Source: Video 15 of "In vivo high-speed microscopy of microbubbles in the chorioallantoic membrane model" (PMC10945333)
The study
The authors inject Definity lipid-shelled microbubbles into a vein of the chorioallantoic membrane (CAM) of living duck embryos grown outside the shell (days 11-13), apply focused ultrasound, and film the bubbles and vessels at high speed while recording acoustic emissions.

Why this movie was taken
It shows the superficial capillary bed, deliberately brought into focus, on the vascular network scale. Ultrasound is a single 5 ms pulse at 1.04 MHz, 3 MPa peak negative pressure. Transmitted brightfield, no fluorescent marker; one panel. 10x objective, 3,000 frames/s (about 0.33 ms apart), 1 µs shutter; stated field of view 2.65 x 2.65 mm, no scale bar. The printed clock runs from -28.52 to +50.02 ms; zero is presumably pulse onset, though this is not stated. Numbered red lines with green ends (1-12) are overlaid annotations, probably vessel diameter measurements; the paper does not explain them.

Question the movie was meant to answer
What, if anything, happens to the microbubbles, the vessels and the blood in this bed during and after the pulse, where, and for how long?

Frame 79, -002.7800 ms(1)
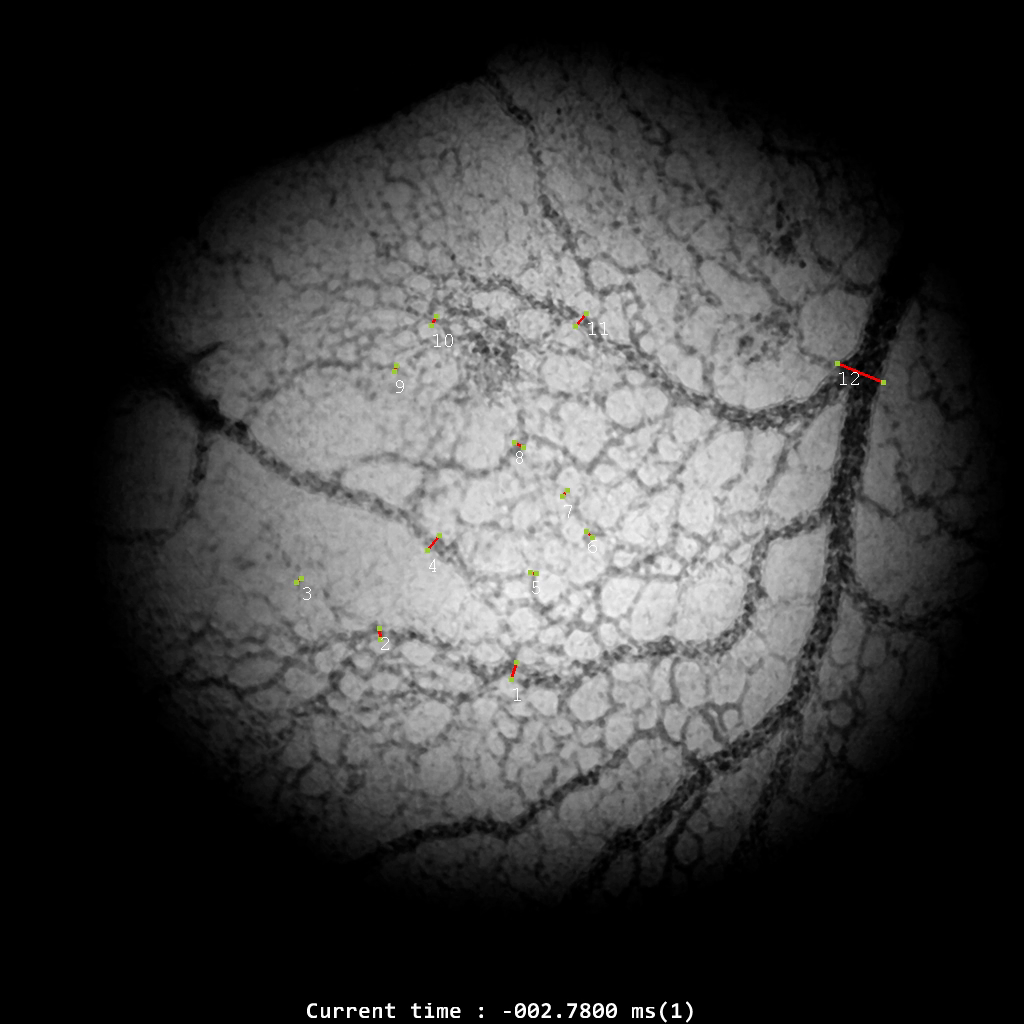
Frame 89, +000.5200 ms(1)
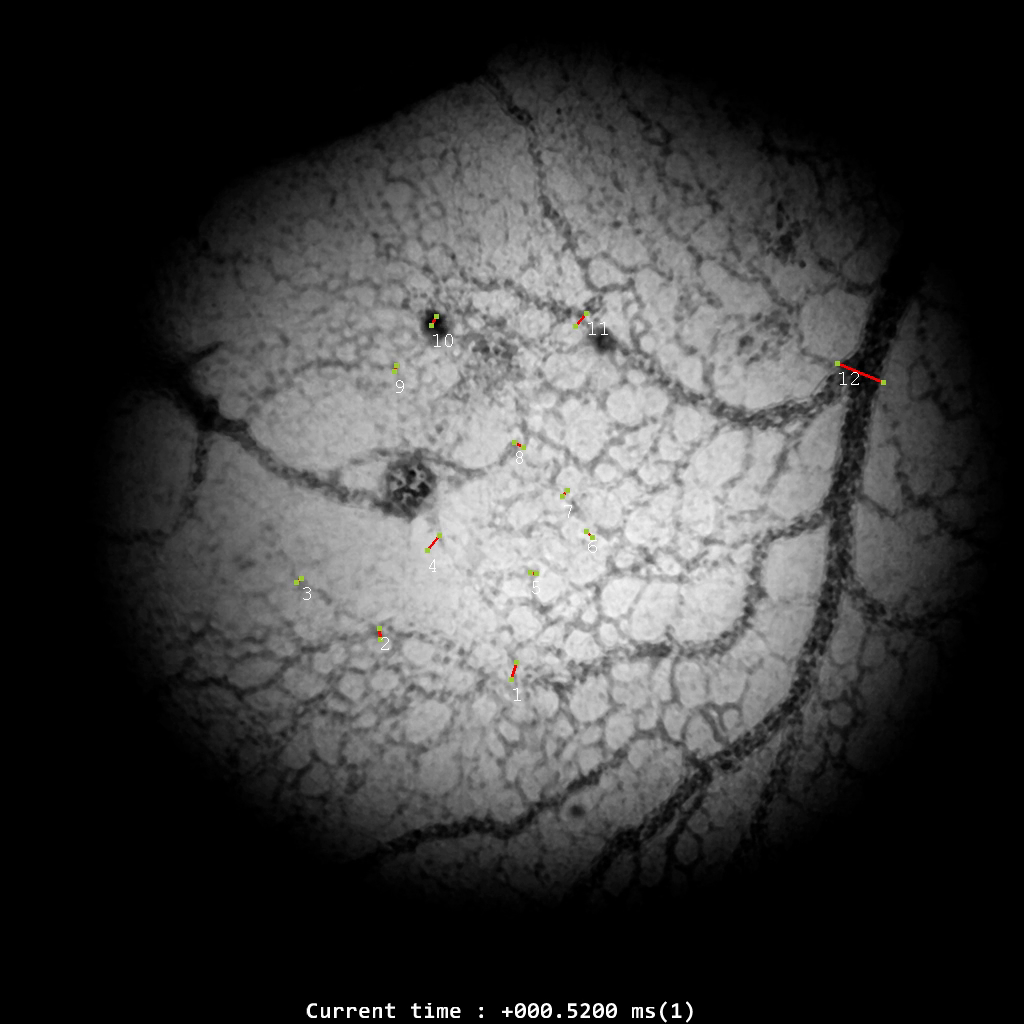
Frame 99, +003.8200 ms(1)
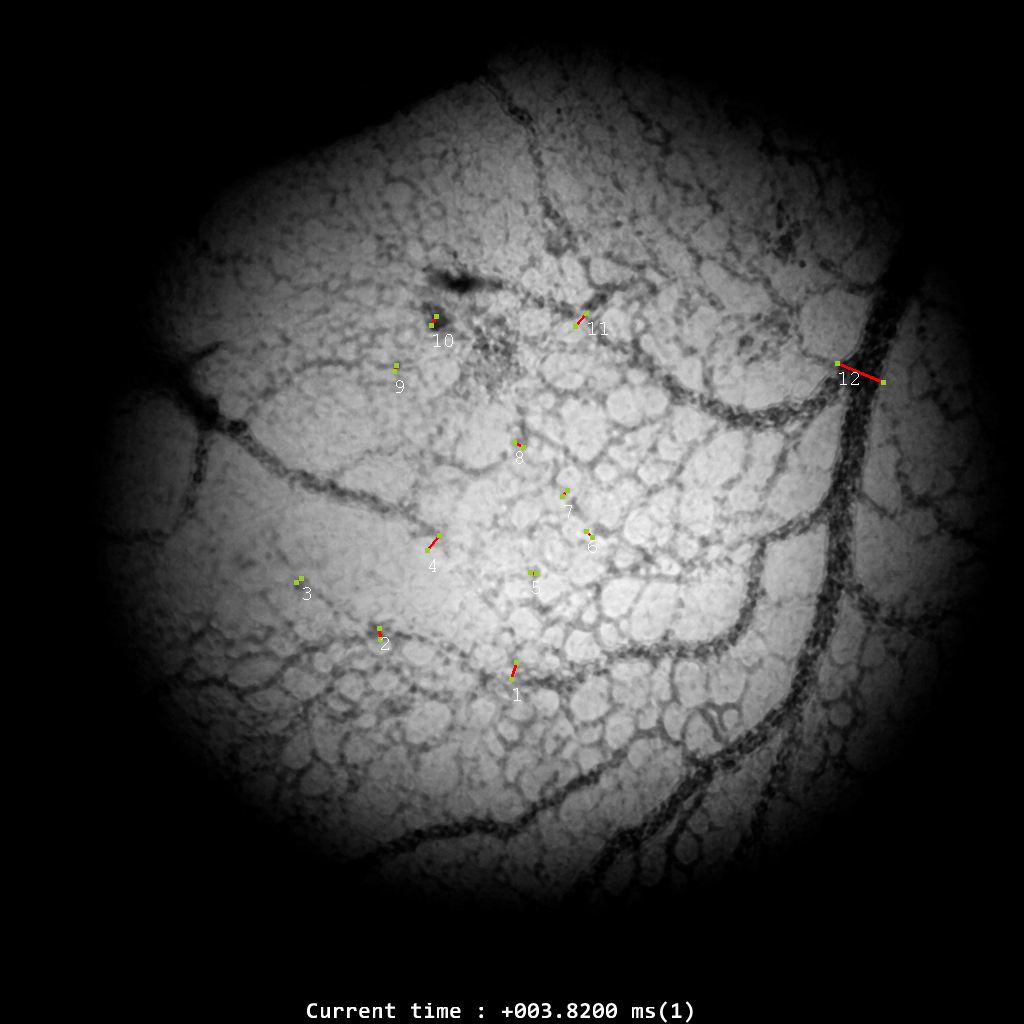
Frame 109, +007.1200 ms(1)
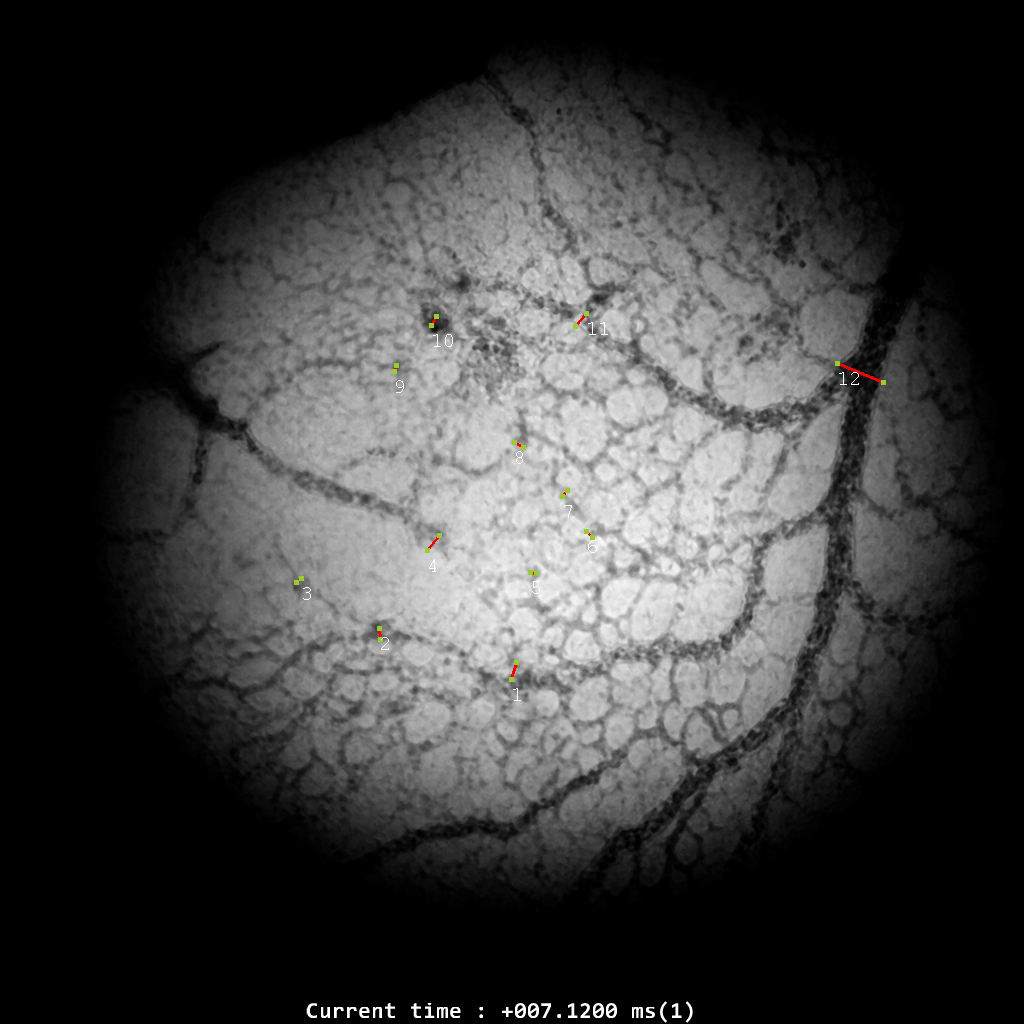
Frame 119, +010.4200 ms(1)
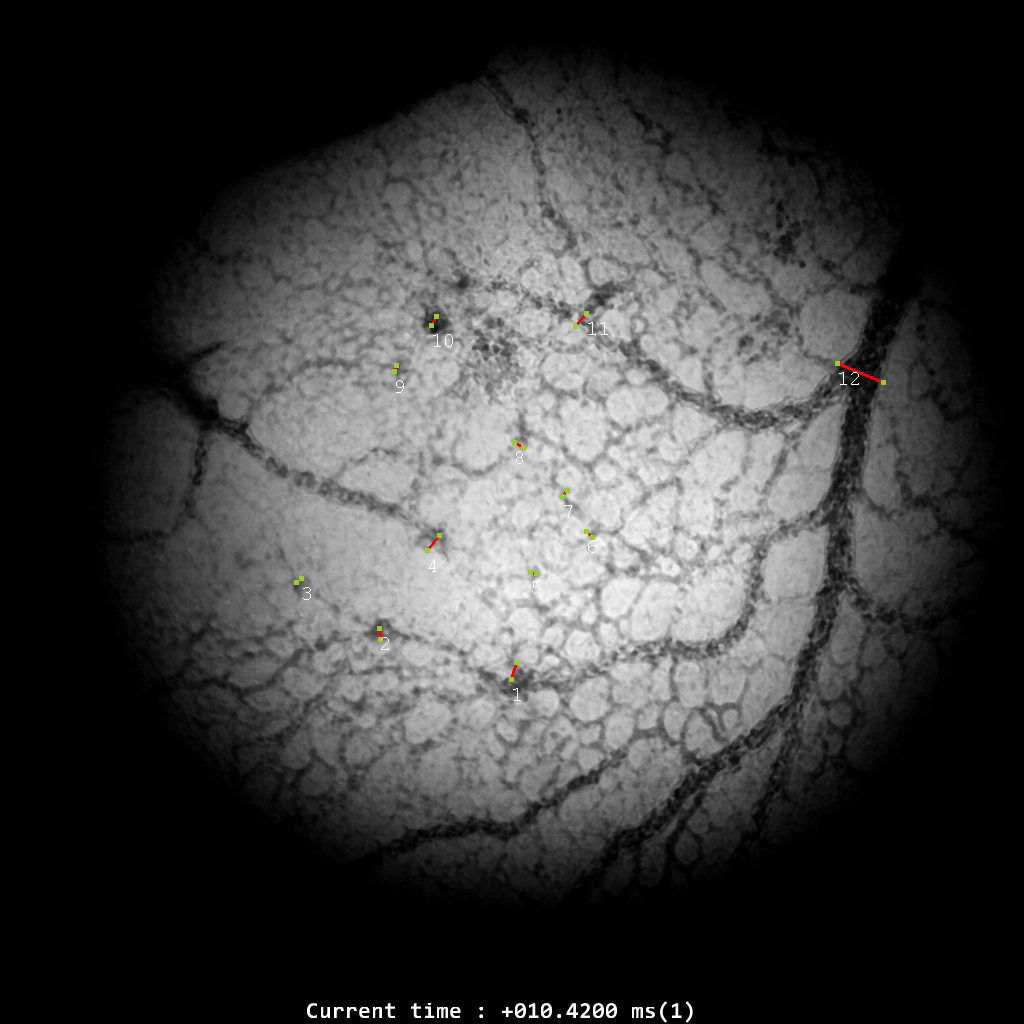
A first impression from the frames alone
The injury acts as a natural cut-open test that locates resistance in the capillary bed. By the notes, the arteriole speeds up from about 1.5 to 19 mm/s and holds near that, while venules go from about 2 mm/s forward to 7-15 mm/s backward. If driving pressure is roughly unchanged and the end opens to near tissue pressure, a roughly 13-fold rise means more than nine tenths of the resting pressure drop lay downstream of marker 4. That is an inference from simple hydraulics. Strong venous backflow also implies venous pressure well above pressure in the injured tissue, so the venous side can bleed at a rate comparable with the arterial side.

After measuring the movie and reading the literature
Torn vessels bleed from artery and vein sides
After ultrasound-driven bubbles tear tiny vessels in one duck embryo membrane, the one feeding arteriole measured runs about 13 times faster and the two draining venules measured run backward for at least 45 ms, which suggests venous pressure above tissue pressure but does not show that the capillary bed holds most of the resistance.

The tests that would settle this claim, pressures in arteriole, venule and tissue and a bubble-free cut, cannot be run on this movie. The one calculation that can be run goes against the claim that nine tenths of the resistance lies in the capillary bed.

The motion itself is real. In 3 of 3 named vessels, one arteriole and two venules, the reader's description holds. The arteriole at marker 4 goes from about 1.6 to 20-24 mm/s and stays there. The venule at marker 1 turns from 2 mm/s forward to 9-19 backward, and that at marker 11 to 6-11 backward. Apart from the stretch beside marker 11, widths change by about 11% or less. Drift is negligible.

The collecting vein reverses above marker 12, nearly stops between the two venules, and runs forward below. One sibling of the arteriole barely changes. These are single vessels in one embryo. Sustained flow toward wounds is also seen in 2 of 2 other leaking movies measured, in 2 of 2 limbs of S4 but only 3 of 4 in S6. S1 (1 MPa) keeps near its original flow.

The likeliest cause is plain bleeding into tissue at a pressure below venous as well as arterial pressure. That is inferred. Several measurements do not fit a simple version: backflow continues past marker 11; two of four blood pools stall for part of the time; and although the late pool at marker 4 (0.80 nL if spherical) roughly matches delivery (1.05 nL), the early pool is smaller than the flow predicts. Venous backflow decays by about a third, so stored blood may contribute.

The resistance argument needs unchanged driving pressure. Backflow implies that the outlet fell below venous pressure, so driving pressure rose. Using both vessels as resistors with a common outlet, the share downstream of marker 4 falls to about three quarters among feasible draws, and the capillary share is unconstrained. The tear removes terminal arteriole, capillaries and venule together, so it cannot single out capillaries. Work on chick membrane already proposes flattened arteriole tips as a site of resistance. My calculation assumes equal outlets and viscosity; it weakens the inference and does not replace it.

The source paper already reports red cells drawn to such points at increased speed, with sustained reversals and reversals up- and downstream, plots a 26.8 mm/s surge and draws converging flow in another network. Figure S12B shows this movie without flow. What is left as new is the measurement of this network, a modest new case of a known effect.

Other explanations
1. Bubble suction or streaming drives the flow (the paper hypothesises pressure gradients from bubble activity). For: it starts with activation and the venules are fastest at first. Against: flow lasts about 45 ms after the pulse starts to matter, with the arteriole flat. As sole cause about 0.05; plausible for the first milliseconds.
2. Elastic discharge of stored blood. For: venous flows decay (marker 1 -18.8 to -12.6, marker 11 -10.6 to -6.7 near the wound; S6 stumps decay to about a third). Against: arteriole flow does not decay. Partial contribution about 0.4; main cause about 0.12.
3. Dilation or shear thinning. Diameter change of 11% or less is worth about 1.2-fold in speed; viscosity is unlikely to give 13-fold (inference). Main cause about 0.02.
4. Tracking artefact or aliasing. Against: low-pass agreement, synthetic recovery, long streaks, drift 0.2 px or less. About 0.02.
5. Resistance downstream of marker 4 is shared by terminal arteriole, capillaries and venule. For: the tear removes everything downstream at once; the venule's estimated resting drop (0.29 mmHg per mPa s) exceeds the arteriole's (0.18). About 0.5.
6. The capillary bed really dominates. For: venules with no marked leak sped up only 1-3 fold. Against: the pressure fall at their outlets is unknown. About 0.4.
Rivals 5 and 6 are not separated by any test here.

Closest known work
Nearest: PMC10945333 (opened; the source): flow drawn to leaks at higher speed, sustained reversals, reversals up- and downstream. Left as new: numbers for 1 arteriole and 2 venules in this movie, the collecting vein's reversal and near-standstill, one little-changed sibling, and the argument against the resistance inference.
PMC9800738 (opened): mouse tumour vessels, microbubble ultrasound, reversal in disrupted and connected vessels; slower imaging, no hydraulics in passages read.
PMC3197572 (opened): laser rupture of single penetrating arterioles in mouse cortex, roughly 100 µm haematoma limited by clotting; a bubble-free analogue; no early arteriole speed-up or venous backflow in passages read.
PMC6303259 (opened): chick CAM; argues flattened arteriole tips carry high resistance (about 17-fold for a flattened tube); no wound test in passages read.
PMC5347440 (search listing only): cortical network pressure simulations.
Searches for CAM pressures returned nothing usable.

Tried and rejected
- Traces that wandered outside vessels: re-routed, bad ones not used.
- The 28 to 41 µm change beside marker 11: not used as dilation.
- S6 pre-pulse speeds: every vessel gave about -0.22 px/frame at correlation 0.14-0.41, a common-mode artefact; little motion over 20 frames.
- Short windows could not track the stagnant vein (correlation mostly under 0.4); longer windows used.
- Brightness jumps every tenth frame: removed by local normalisation.
- Volume balance kept only as a rough late check, since early frames at marker 4 do not match.
- Absolute pressures not claimed: viscosity and tissue pressure unknown.

